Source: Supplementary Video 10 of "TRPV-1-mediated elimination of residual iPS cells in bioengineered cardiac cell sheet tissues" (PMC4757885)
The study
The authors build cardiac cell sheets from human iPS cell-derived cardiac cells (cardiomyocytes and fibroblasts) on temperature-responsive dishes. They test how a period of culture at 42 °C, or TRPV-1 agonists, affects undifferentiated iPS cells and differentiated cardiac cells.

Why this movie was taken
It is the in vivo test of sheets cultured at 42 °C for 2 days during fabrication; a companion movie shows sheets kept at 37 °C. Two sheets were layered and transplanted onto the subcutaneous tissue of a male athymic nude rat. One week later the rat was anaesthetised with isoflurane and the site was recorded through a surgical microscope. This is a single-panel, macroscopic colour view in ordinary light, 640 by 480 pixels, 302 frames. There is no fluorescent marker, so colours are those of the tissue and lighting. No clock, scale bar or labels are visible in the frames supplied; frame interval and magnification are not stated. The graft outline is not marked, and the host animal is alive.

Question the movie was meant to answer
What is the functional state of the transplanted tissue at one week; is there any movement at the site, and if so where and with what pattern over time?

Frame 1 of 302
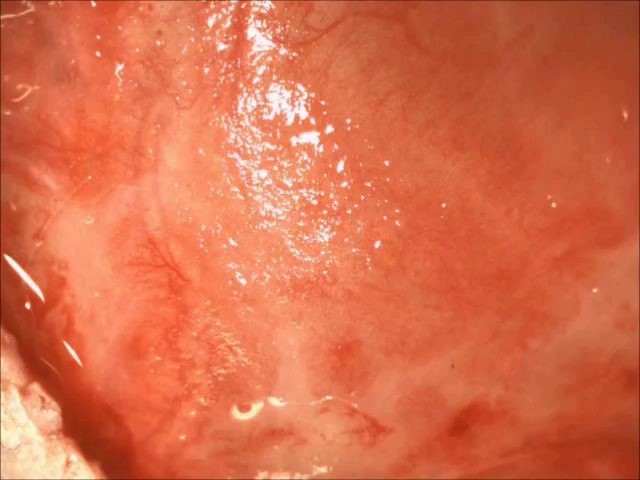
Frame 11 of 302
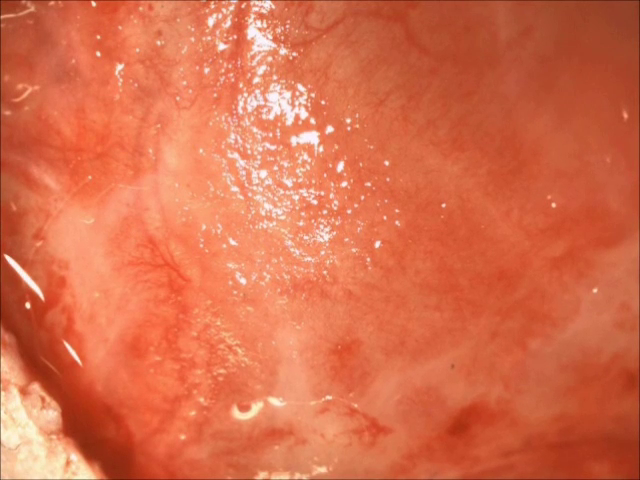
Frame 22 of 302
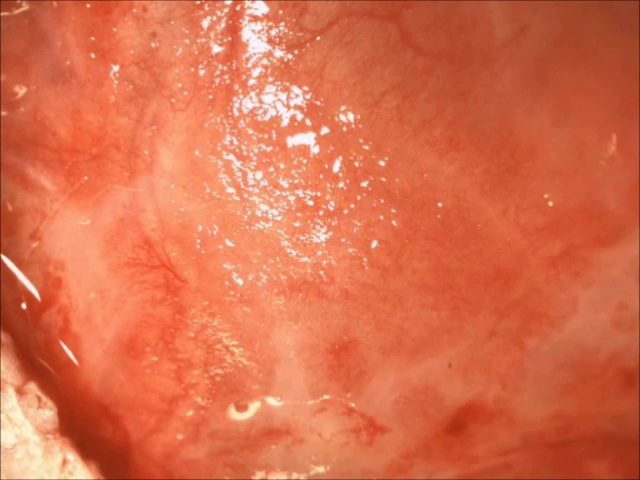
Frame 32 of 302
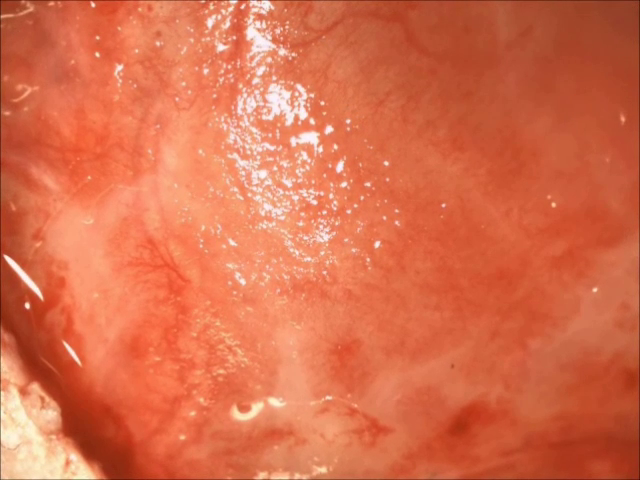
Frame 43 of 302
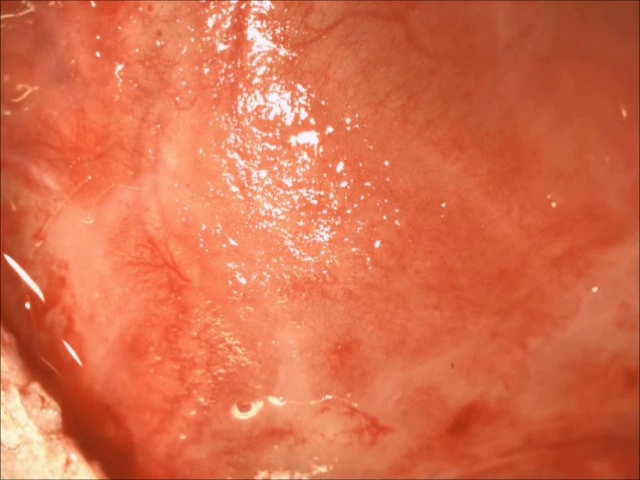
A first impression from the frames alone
Local beat and host breathing run as separate oscillators, close to a 5:2 ratio with slow drift. Seen (dates from the notes; margin jumps also in the kymograph): local pulls peak near 6, 21, 39, 56, 73, 89, 106, 124, 142, 159, 176, 195, 212, 229, 247, 265, 283 and 301, breaths near 23, 66, 109, 151, 194, 236 and 279. The mean intervals, about 17.4 and 42.7 frames, give about 2.46 beats per breath. On alternate breaths the nearest beat falls about 2 frames before, 3 before, 1 after and 4 after the breath peak, so the phase slides instead of locking. Inference: the beat has its own pacemaker, most simply the human cardiomyocytes. The near-5:2 ratio is probably chance, but seven breaths cannot exclude weak, incomplete entrainment by stretch.

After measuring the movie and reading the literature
Graft beat and host breathing run separately
In one filmed rat, tissue at a human heart-cell graft site pulls at its own slowly lengthening rhythm while breathing stays steady, so the near match of five pulls to two breaths is only passing.

What cannot be tested comes first: there is no electrode record, respiration trace, imposed breathing rate, cell marker or frame rate. The pacemaker's identity is therefore inferred. The counts are one graft, one animal, seven breaths and 17-18 beats.

Within that movie the first reader was right. Breathing shifts the whole field seven times, 42.6 ± 0.4 frames apart. A second, local tug repeats about every 17.4 frames. With breathing harmonics and field-wide motion removed it is the dominant peak, and it lies between breath harmonics. In breath-free frames it leads in four of eight regions, the glistening patch and the tissue below and to the right. In the other four, including the wound edge and the top-right vessel, a breath harmonic leads. It is not a respiratory harmonic, and camera shake is unlikely.

The mean ratio of 2.45 hides a trend. The beat slows from about 16.7 to 18 frames while breathing does not. All 24 region, filter and edge variants agree, though they share one recording; none of 200 constant-rate simulations came close. The movie starts near 5:2, with nearly steady phase for three breaths, then slides by 0.7 cycle. A lock lasting the whole movie is excluded; a brief one at the start is not.

The companion movie of 37 °C sheets has a local rhythm of about 14.3 frames, near two per breath. Three glint traces show one long interval shifting it by 2.6 to 4.1 frames, but in a wider check only 88 of 161 usable traces showed a slip above one frame. This is partial support from one event.

The likeliest biology is spontaneous beating of the human cardiomyocytes. Similar sheets around rat veins beat independently of the host heart (PMC5371992), the nearest published result. What remains new is a comparison with breathing, in one animal, and the slowing.

Might stretch still nudge the beat? Intervals containing a breath are about 0.6 frame shorter (p 0.01 to 0.05), and stretch transiently speeds cultured cardiomyocytes (PMC9541716). Against this, the sign reverses in two of 24 variants, two other phase tests are null, Video 9 gives only weak correlations, and the test was chosen after looking. It stays a lead. Changing ventilator rate during a graft electrogram would decide.

The parts of the paper read report beating only, with no timing. This is a modest, expected extension of known graft autonomy.

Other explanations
1. Breathing harmonic or after-movement: ~1%. Against: non-integer frequency, different map, drifting rate.

2. Rat heartbeat: ~3%. Rat rate is 300-400/min in PMC5371992, i.e. 4.5-6 frames at an assumed 30 frames/s, not 17.4. No clock or ECG, so not closed. A field-wide peak at 0.131 cycles/frame might be pulse or vibration; unidentified.

3. Camera shake or glint flicker: ~1%. Little field-wide power; present off the glint patch.

4. Stable 5:2 entrainment all through: ~1%. Phase slides ~0.7 cycle; simulated exact 5:2 gives no such curvature. Transient locking in the first ~100 frames: ~10%, not excluded.

5. Weak pull by stretch, added to a separate pacemaker: ~15%. For: breath-containing intervals ~0.62 frame shorter (7 versus 9-10 intervals; p 0.034, 0.025; uncoupled simulation 0.01, 0.05); sign negative in 22 of 24 combinations. Against: positive in 2 of 24 (glint patch), size -1.45 to +0.47, first-harmonic tests null (p 0.20, 0.92), post hoc, breath leakage possible. In Video 9, excluding the slip, the two-beat interval did not depend on offset from the breath (r 0.20) and tracked breath intervals weakly (r 0.34, n 8).

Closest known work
NEAREST: PMC5371992 (passages opened), human iPS cardiac sheets around the rat vena cava: beating independent of host artery pulsation, graft potentials independent of the host heart, 54 ± 6/min at 4 weeks. Same: autonomous human sheet in rat. Differs: site, electrodes, comparison with heart; pressure was measured in apnoea, so breathing was removed. Left as new here: a timing comparison with breathing in one movie, and a slowing over 302 frames.

PMC4498815 (passages opened): human patches uncoupled from the rat heart, 68.4 ± 11.5/min.

PMC8971499 (passages opened): graft and host ECG recorded with ventilator stopped to suppress respiratory artefact.

PMC5797104 (passages opened): theory, with cited experiments, of mechanical entrainment and bursting of cardiomyocytes; in vitro.

PMC9541716 (passages opened): stretch and release transiently raise beat rate in murine cultures.

PMC8313529 (passages opened): compression raises spheroid beat rate.

PMC4757885 (source, passages opened): same movie, no timing.

Nine searches of titles and abstracts showed no paper timing graft beat against host breathing.

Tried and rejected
Raw-motion amplitude maps: dominated by glints and breaths. Harmonic-subtracted spectrum of Video 9: breath jitter and a beat near 2:1 split the peak, so local traces were used. Breath-phase modulation by first harmonic: null. Video 9 paired intervals: r -0.01 to 0.53 in three traces. Video 9 level crossings: false crossings at breaths. First regional periodogram: code error, rerun. Template matching across Video 9: 161 of 1536 traces passed, many at image edges, and the slip exceeded 1 frame in 88, so Video 9 was demoted to partial support. 'Return to the earlier offset' in Video 9 held in 64 of 161 traces, so I dropped it as evidence for a pull.

